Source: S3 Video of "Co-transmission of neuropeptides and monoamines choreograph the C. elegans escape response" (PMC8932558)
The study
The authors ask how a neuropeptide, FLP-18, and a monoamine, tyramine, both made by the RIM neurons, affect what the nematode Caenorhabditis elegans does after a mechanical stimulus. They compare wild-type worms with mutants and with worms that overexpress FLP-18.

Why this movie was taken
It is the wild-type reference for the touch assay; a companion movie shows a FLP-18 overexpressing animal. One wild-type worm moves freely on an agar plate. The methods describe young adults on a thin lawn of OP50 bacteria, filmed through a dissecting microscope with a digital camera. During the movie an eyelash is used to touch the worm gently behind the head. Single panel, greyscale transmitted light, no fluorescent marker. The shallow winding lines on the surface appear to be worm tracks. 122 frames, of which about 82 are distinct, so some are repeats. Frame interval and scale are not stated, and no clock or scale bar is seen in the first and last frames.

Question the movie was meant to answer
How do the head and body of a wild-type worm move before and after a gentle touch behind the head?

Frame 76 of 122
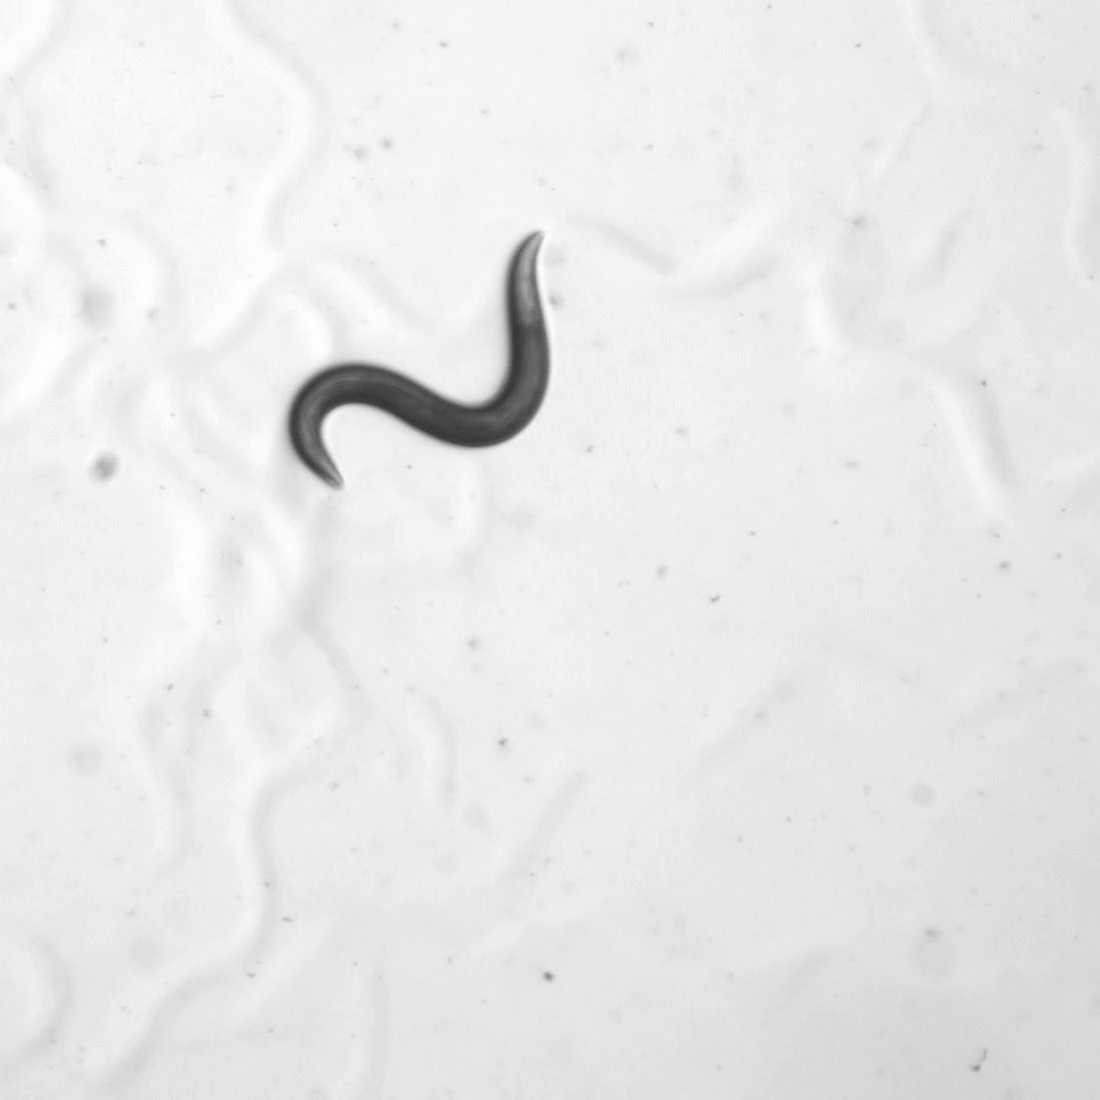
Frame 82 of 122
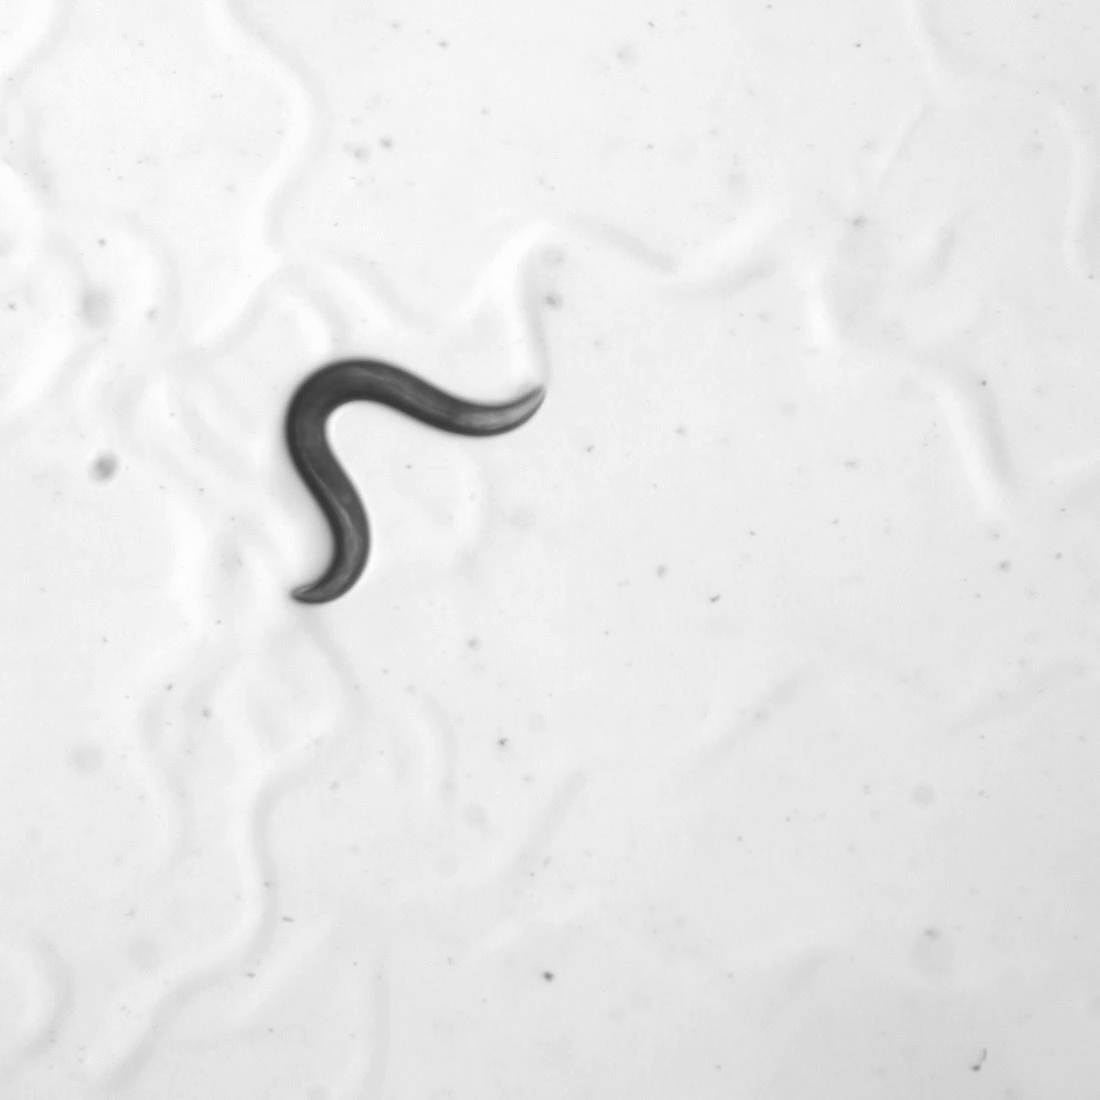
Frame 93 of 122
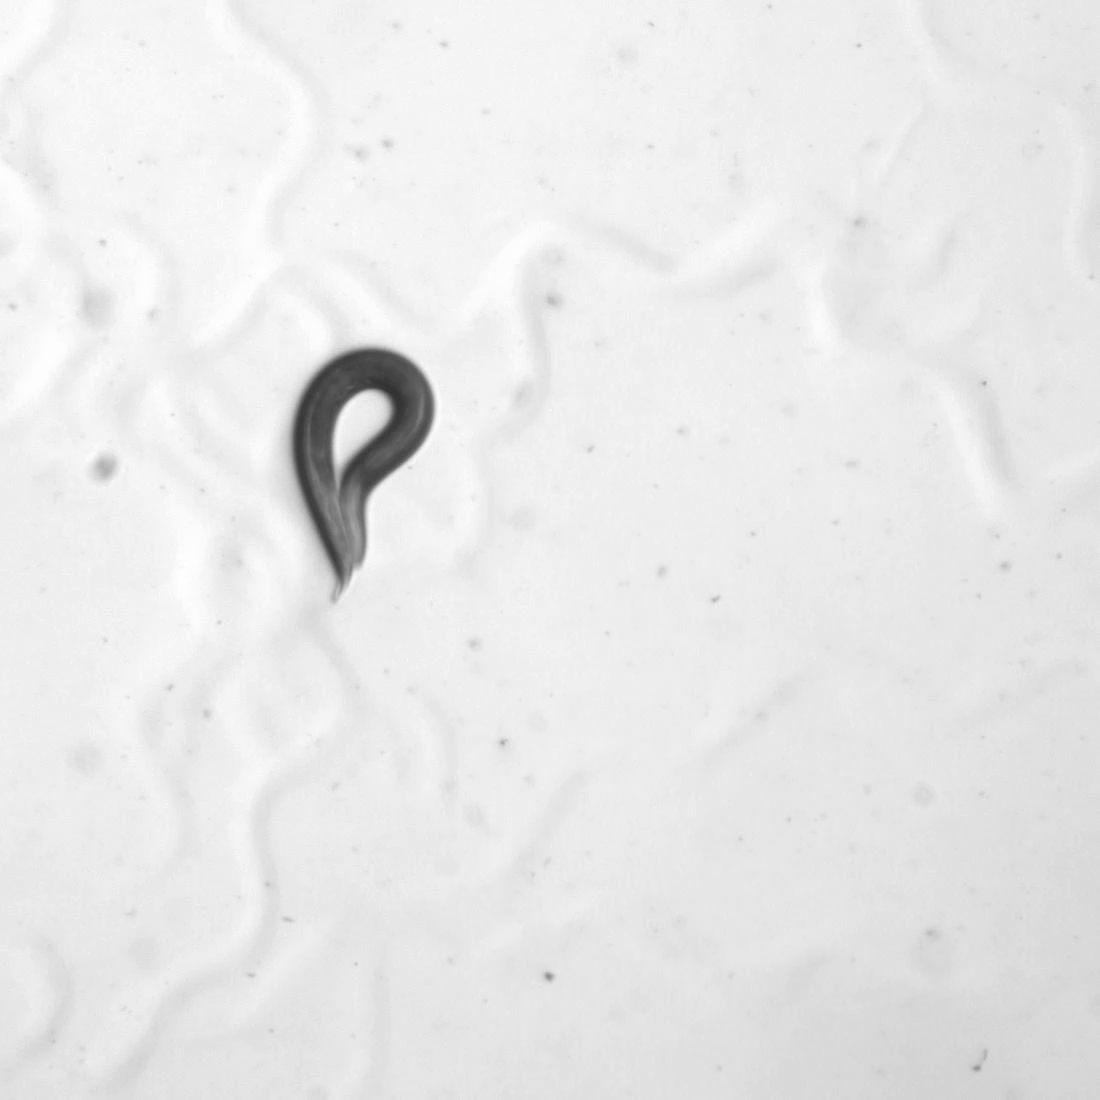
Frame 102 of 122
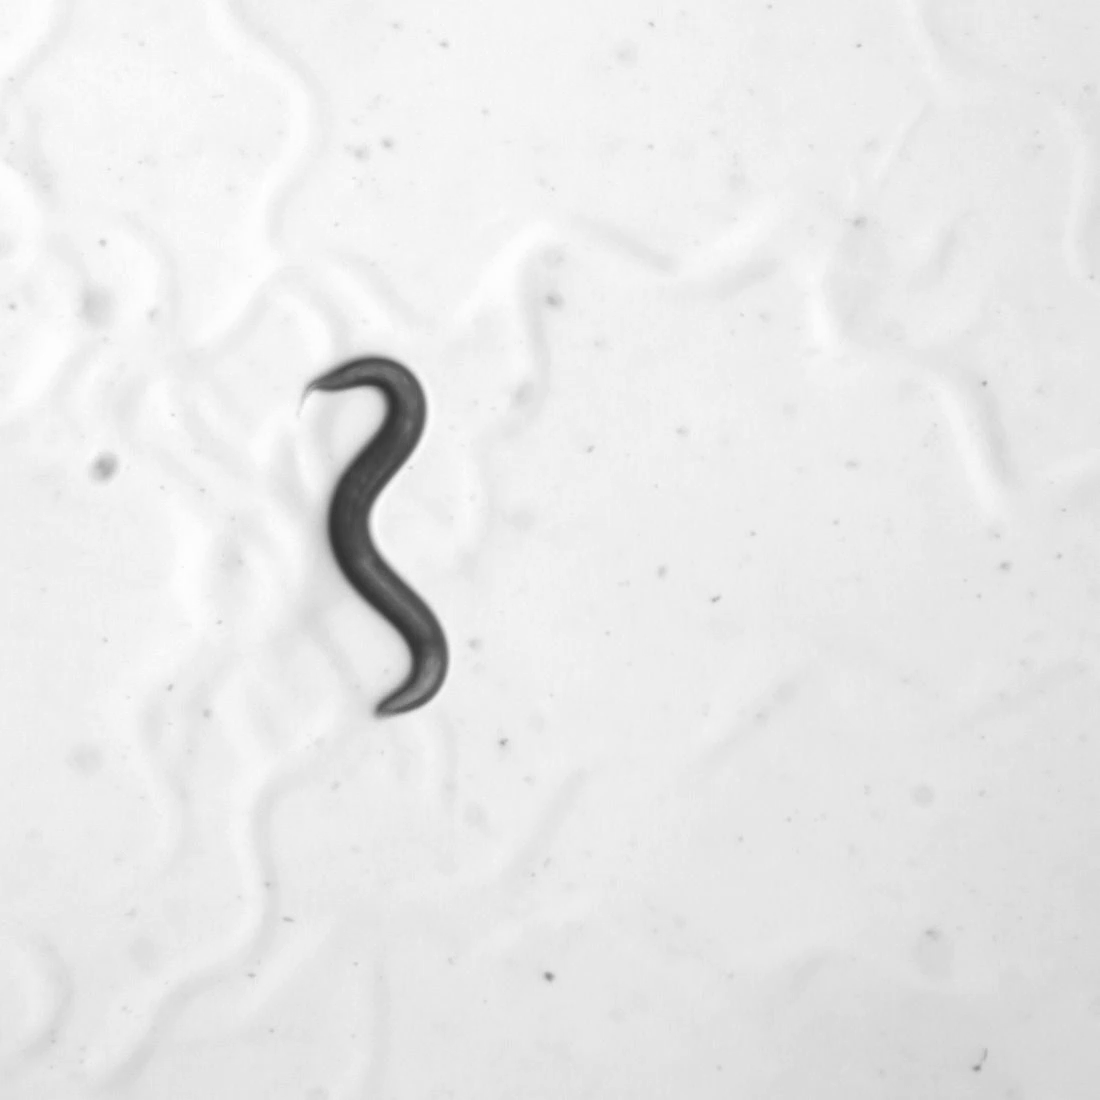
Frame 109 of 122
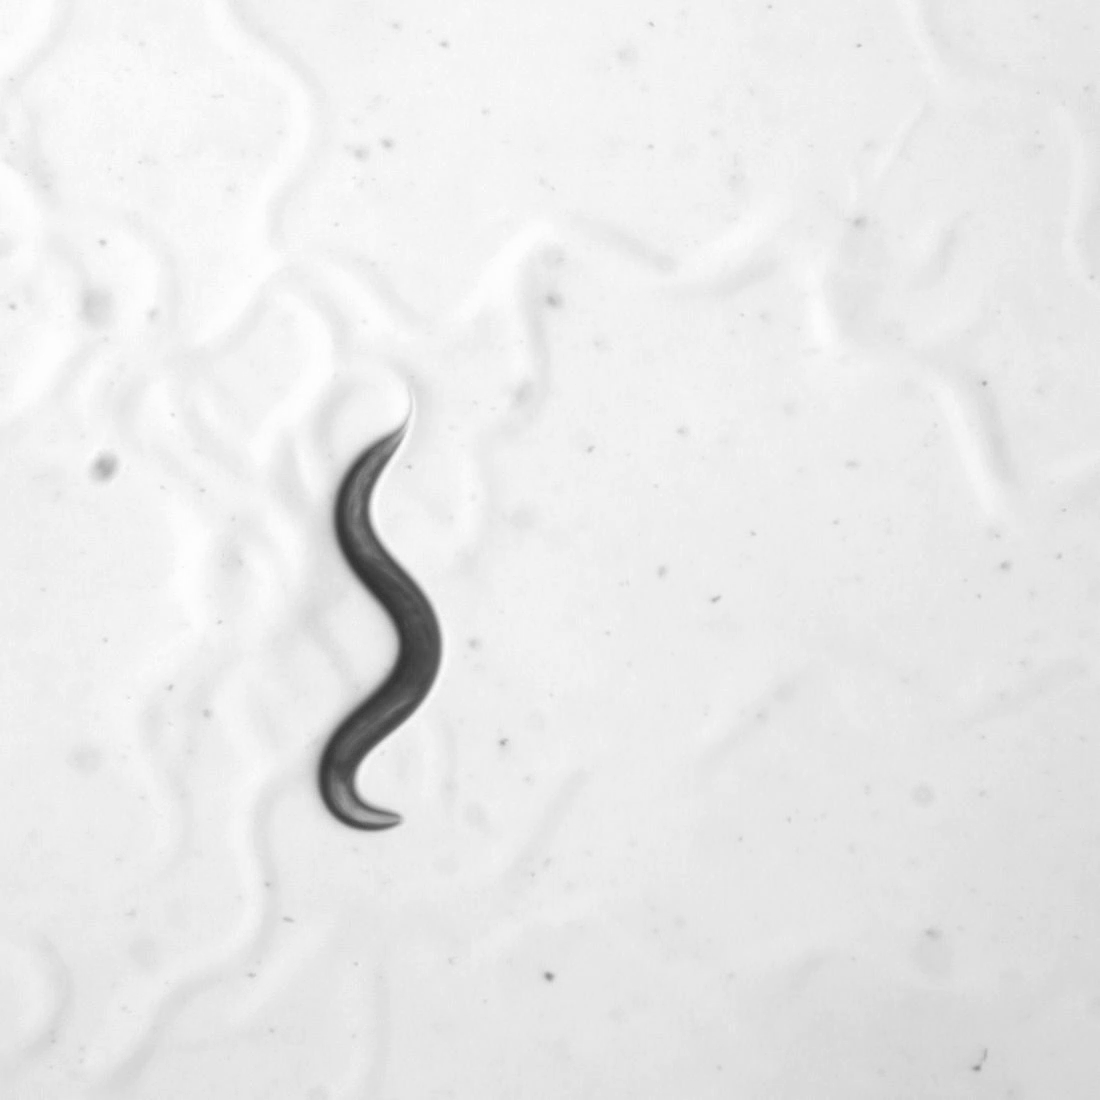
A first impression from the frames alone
One bend seems to run headward in reversal, become the omega bend, then run tailward in forward crawling. Seen: the tail hooks over at about 73-76, and the crest it leaves stays at almost the same place on the agar while the body backs through it. By 84 this crest lies in the front half. The head then curls to its concave side (87-93), and the animal is drawn forward through the same crest until the tail leaves it at about 105-108. The notes treat the omega curl as a new event inside the front bend and do not say that this bend was launched from the tail. Inference: the turn may be built by deepening a bend inherited from the reversal wave, so the end of backing and the side of the turn could be gated by bend phase. Forward and reverse circuits would then hand over one standing curvature rather than reset the body. Coincidence is possible in one animal.

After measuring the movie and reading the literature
Escape turn adds a head bend to backing wave
In one touched wild-type worm, the turn after backing began as a new deep bend at the head that joined an older same-side bend started at the tail, and the new bend, not the old one, formed the peak that the worm crawled out through.

Tests that could settle the phase idea (many reversals scored by bend phase, or AVA silenced at set phases) cannot be run on these movies, so the gating claim is untested. What follows is one wild-type turn and one FLP-18 overexpressing turn.

The first reader proposed that a bend launched from the tail during backing becomes the omega bend and then carries the worm forward. Part of this is seen. In fitted centrelines for frames 60-122, a bend starts at the tail at frame 73, runs headward and sits at 0.39 body lengths from the nose when backing stops at 86-87. Its crest stays still on the agar, but an earlier bend does the same; this is crawling without slip.

The omega crest is not that crest in the wild-type worm (1 of 1). From frames 84-85 a second bend appears at the head on the same side while the inherited one is still distinct. An independent skeleton shows both peaks and a trough (16.5, 4.8 and 10.9 rad per body length at 86), though heavier smoothing weakens the trough. The head peak runs tailward and the older peak becomes its shoulder. The exit crest lies 89 px, about 0.17 body length, from the inherited crest, and same-side bend rises from about 148 to 281-316 degrees.

The S4 turn is a weaker match. The tail-launched bend does lead into the turn, but the double peak is clear in one frame with a small trough, the exit crest is only about 0.1 body length away, and five coil frames could not be tracked. S1 and S2 give no touch-evoked turn to test.

Arrival of a same-side bend at the neck is not enough to end backing: 3 of 5 arrivals, one in S3 and two in S4, did not. In S4 a same-side head peak at 72-74 also failed to end it. A permissive role remains possible; chance also remains possible. The cause of the head bend is not visible here.

The source paper describes a ventral head swing then a deep body bend, and measures head angle and turn closure; its kymographs are of free locomotion. S1 Fig and several others were not opened. The nearest paper opened, Broekmans 2016, describes escape turns in 91 worms as body wave plus a head-curvature pulse running head to tail. What is left as new is small: the specific bend the pulse merges with, measured in one wild-type turn.

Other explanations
1. One inherited bend deepens and changes direction (the reader's reading). For: unbroken same-sign region, and in S4 nearly one peak. Against: in wild type, two peaks and a displaced exit crest. About 15%.
2. Backing ends when a turning-side bend reaches the neck. For: both turns (2 of 2) fired with a same-side bend in the front half (0.42 L at 84 in S3; 0.27 L at 113 in S4). Against: 3 of 5 same-side arrivals at the neck did not end backing (one in S3 about 73; two in S4 about 72-76 and 92-95). As a sufficient trigger, below 5%; as a permissive condition, about 15%. The needed test, many reversals scored by phase or AVA silenced at set phases, cannot be run here.
3. Chance side match. A same-side bend lies in the front half for much of each cycle, and touch omegas are reported always ventral (n>=250). Two turns cannot exclude it; this may hold together with the merger.
4. A same-side head bend on an inherited bend is enough to cause the turn. Against: in S4 at 72-74 a head peak of 13.7-15.9 rad/L on the same side did not end backing. FLP-18 overexpression keeps head swings during backing, so this may not apply to wild type.
5. Fitting artefact. Unlikely (under 5%) for the wild-type double peak, since the independent skeleton agrees.

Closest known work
Nearest: PMC5030097 (opened), Broekmans 2016, 91 tracked escapes: coiled turns are body-wave phase plus a head-curvature pulse; a head swing marks the end of reversal and the omega pulse runs head to tail, with the body wave progressing during the turn. What is left: naming and measuring the particular tail-launched bend that the pulse merges with, in 1 wild-type turn.
PMC3614513 (opened): a steep ventral head bend starts the omega and propagates posteriorly; always ventral (n>=250); likelier after long reversals.
PMC7338056 (opened): curvature kymographs of turns; AIB-RIV coupling triggers the turn and feedback ends backing. No bend-phase gate in passages read.
PMC11057871 (opened): model driven by an escape kymogram; figure not viewed.
PMC8560089 (listing only): phase responses of undulation.

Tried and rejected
Backward tracking from 106 through the coil fails before about 92 (residual 0.244 at 88); the forward track is used to 94. Skeleton peaks at frame 83, and the one at 0.05 L at frame 87, may be head-tip effects and are not counted. Integrated angle at frame 100 picked the wrong region (0-0.2 L) and is not used. S4 coil tracked from 140 was poor (0.12-0.17) and was refitted from 150 with a shorter length; 123-127 left blank. S1: top worm already curled at the start. S2: the coil is at the tail during backing.

